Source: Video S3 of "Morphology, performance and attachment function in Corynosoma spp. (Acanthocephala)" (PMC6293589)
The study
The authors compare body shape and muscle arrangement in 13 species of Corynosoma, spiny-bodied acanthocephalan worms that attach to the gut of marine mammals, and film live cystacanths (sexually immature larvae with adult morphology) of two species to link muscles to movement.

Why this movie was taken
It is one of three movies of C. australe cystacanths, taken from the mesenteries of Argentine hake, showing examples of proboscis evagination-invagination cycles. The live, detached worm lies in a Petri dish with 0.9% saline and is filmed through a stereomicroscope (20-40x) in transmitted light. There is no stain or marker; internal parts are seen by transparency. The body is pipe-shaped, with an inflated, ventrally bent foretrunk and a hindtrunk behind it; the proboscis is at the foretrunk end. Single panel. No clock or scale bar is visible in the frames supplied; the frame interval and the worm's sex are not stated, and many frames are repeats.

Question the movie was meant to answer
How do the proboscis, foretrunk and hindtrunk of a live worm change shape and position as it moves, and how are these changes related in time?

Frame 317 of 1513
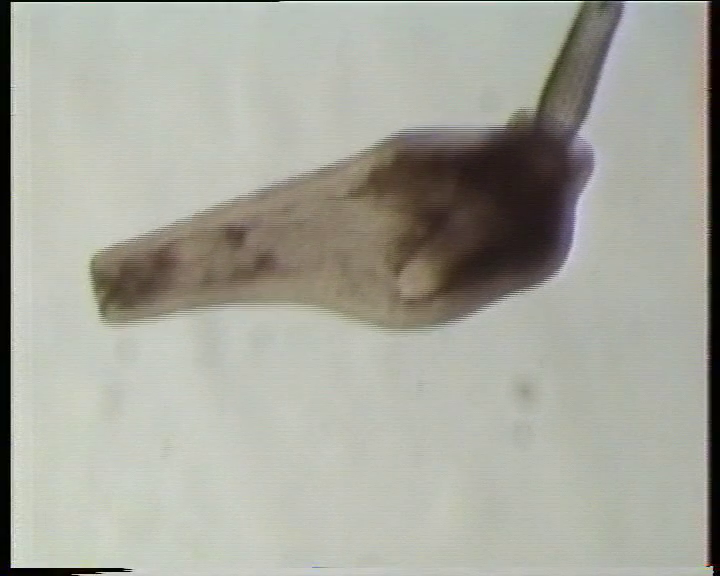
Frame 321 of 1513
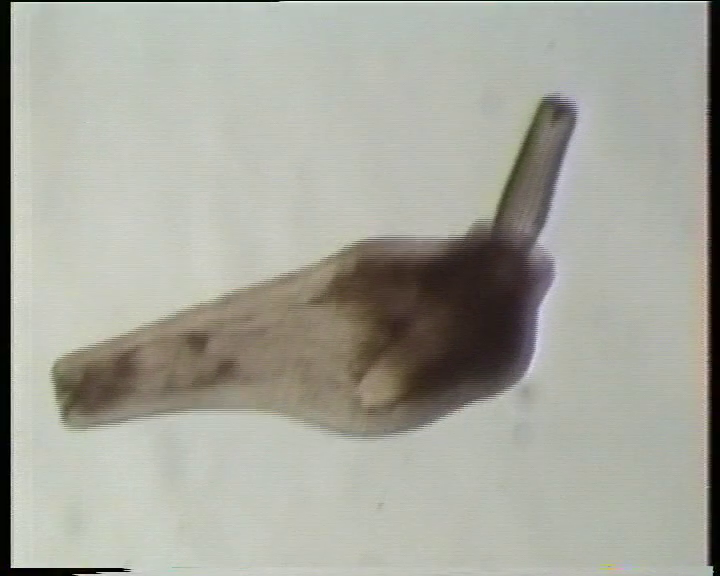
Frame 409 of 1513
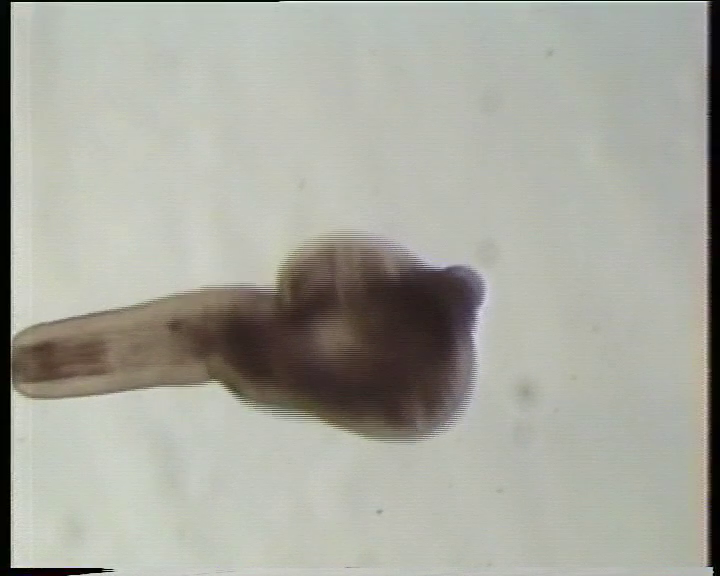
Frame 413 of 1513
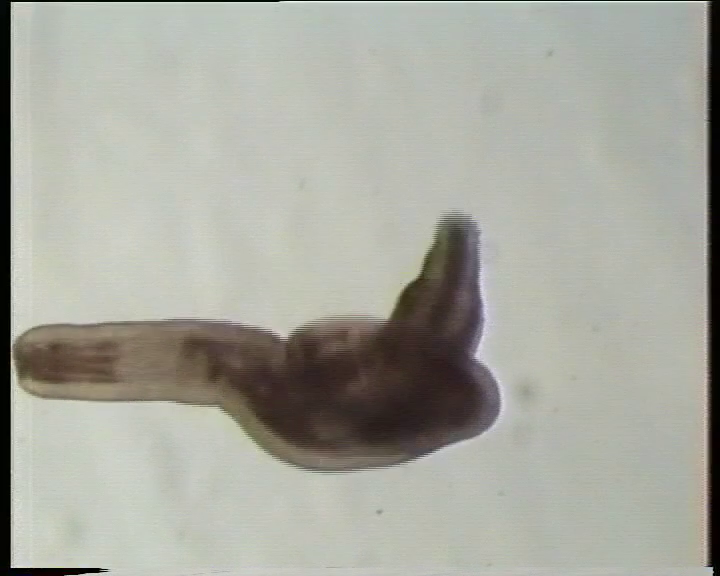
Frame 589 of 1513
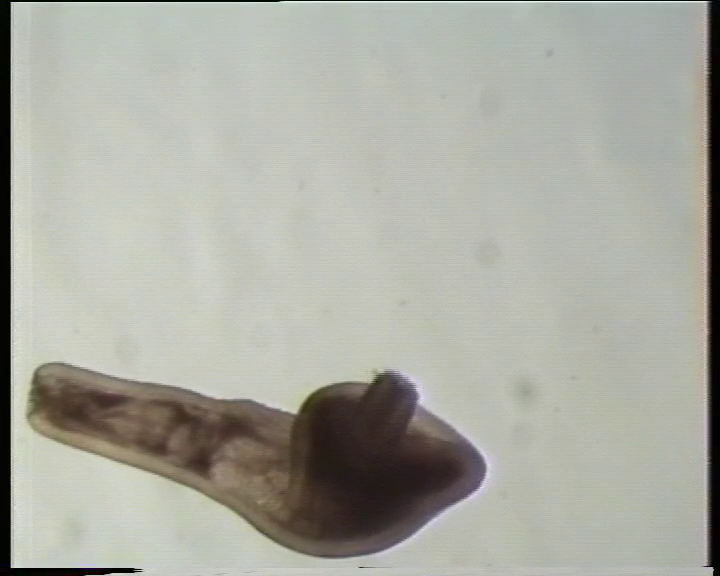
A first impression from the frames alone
Successive eversions recruit more of the foretrunk: short collar, then pale cone, then long dark-filled cone. Seen: in cycle 1 (217-346) the proboscis leaves a wide foretrunk through a short pale collar, while the pale-ended receptacle-like tube stays far back. In cycle 2 (433-476) it sits on a mostly pale cone. In cycle 3 (653-735) the cone is longer and dark-filled. In cycle 4 (908-951) most of the dark foretrunk contents and wall are stretched into it. Cycle 5 (1153-1210) again has a long, broad cone. Inference: proboscis eversion and anterior foretrunk protrusion are separable modules, and the second is added in a graded way, perhaps as an escalating search for something to grip. The notes treat the cycles mainly as repeats.

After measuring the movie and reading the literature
Spiny worm everts proboscis with neck tucked in
In one of six filmed extensions, a larval worm pushed out most of its hooked proboscis while no neck showed outside the body; in the other five the neck and front of the body came out too, by amounts that differed but did not keep growing to the last.

The tests that would settle cause and trend could not be run: there is no second view, no muscle or pressure record, and only one worm with five cycles, plus one cycle in Video S1 that may or may not be another worm.

Acanthocephalans anchor with a hooked proboscis that turns inside out from a receptacle; in Corynosoma the neck and front of the foretrunk can also be pushed out. The first reader saw five eversions recruit ever more foretrunk.

Differences between cycles are real. The cone behind the proboscis reached 36, 96, 136, 132 and 104 pixels. Cycle 1 was shortest and cycle 2 next under every setting. Whether growth continued to cycle 4 depends on where the cone is said to end: with the wider limits it did, with the narrower ones it peaked at cycle 3. Cycle 5 was not longer at the 100-130 pixel limits, but the worm had rolled, so its length may be foreshortened. Absolute dark area in the cone rose over cycles 1 to 3 with cone size, while the dark fraction showed no steady rise and changed within cycles as fluid moved. A staircase over the first cycles is thus present but short and unreplicated; S1's only cycle was already long, 1.64 hindtrunk widths. Video S2 cannot help, being this clip rotated, and S4 has no eversion.

The clearest event is cycle 1. In 1 of 6 independent eversions, hooks emerged directly from a foretrunk collar with no neck showing. A foretrunk bulge came first, and the tip stayed turned in, so eversion was incomplete. In cycles 3 to 5 and S1 the cone led; cycle 2's onset is not resolved.

Retained contraction of the neck retractors is my inference. Hindtrunk width at one frame per cycle was similar (78 to 80 pixels), but the hindtrunk was wider later in cycle 1 and its median was the widest, so a weaker squeeze remains possible.

The source paper already reports partial and complete eversion, relaxed retractors as a condition for unfolding, and a proboscis that can stay out while the neck goes in. Figures 6 and 7 show neck-in with proboscis-out only during withdrawal, and its Acanthocephalus scheme everts after elongation. What remains is one small exception to that sequence.

Separable movements: supported by 1 of 6. Variable protrusion: supported. Escalating search: not supported, not excluded. More worms, filmed from two sides, would decide.

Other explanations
1. Escalating search: for it, the cone rises over cycles 1-3 in every setting and over 1-4 with end widths of 110-130 px (a chance rise of four has probability 1/24 if orders are equally likely), and dark area rises over 1-3. Against it, cycle 5 is shorter than or about equal to cycle 4, and S1's only cycle is already long. Cycle 5 is also the rolled view, so its fall could be foreshortening. Nothing tests 'search for grip'. About 15%.
2. Body roll and tilt: the worm rolls before cycle 5. It may explain part of the spread among cycles 2-5 (about 40%), less likely the missing neck of cycle 1, where hooks reach the collar in profile (about 10%). No second view exists.
3. Weaker or shorter trunk squeeze in cycle 1: not excluded, as above, about 25%.
4. Fluid phase creates the pale/dark contrast: supported in cycles 2, 3 and 5, not in cycle 1; about 65% for the colour part only.
5. Splicing: large jumps viewed show blur or displacement; S2 carries 502-1081 in the same order, which says nothing of cycle 1 or 5. Under 10%.

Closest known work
Nearest: PMC6293589 (opened, the source): same movements and muscle roles, partial and complete eversion, proboscis able to stay out as the neck goes in. What is left: one eversion that begins and continues with no protruding neck cone, and cycle-by-cycle lengths. Hammond's A. ranae work, seen only through that paper's supplement: separate proboscis and neck muscles, eversion as foretrunk elongation is complete. PMC11628437 (opened): fixed cystacanths with proboscis evaginated and hindtrunk not exserted, a different pair of parts, no movement analysis. Seven searches listed no other live analysis of these movements in this open collection; Hammond's originals were not available there.

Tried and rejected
S2 as a replicate: same footage rotated. Dark area as an independent measure of recruitment: it follows cone length and fluid phase. Checks returned no output and were replaced. Isolated cone spikes near 463, 1156 and 1250 were read as segmentation slips. The automatic cone cannot separate neck from spiny foretrunk; a step at 445 suggests a neck on a foretrunk sleeve. 'Receptacle-like tube' was not verified. My earlier wording that similar hindtrunk widths make a weaker squeeze unlikely is withdrawn. Tests not run because the call limit was reached: hindtrunk width through each eversion onset, frame-by-frame onset of cycle 2, and whether S1 is the same individual. Not possible here: a second view, muscle activity, pressure, more worms.

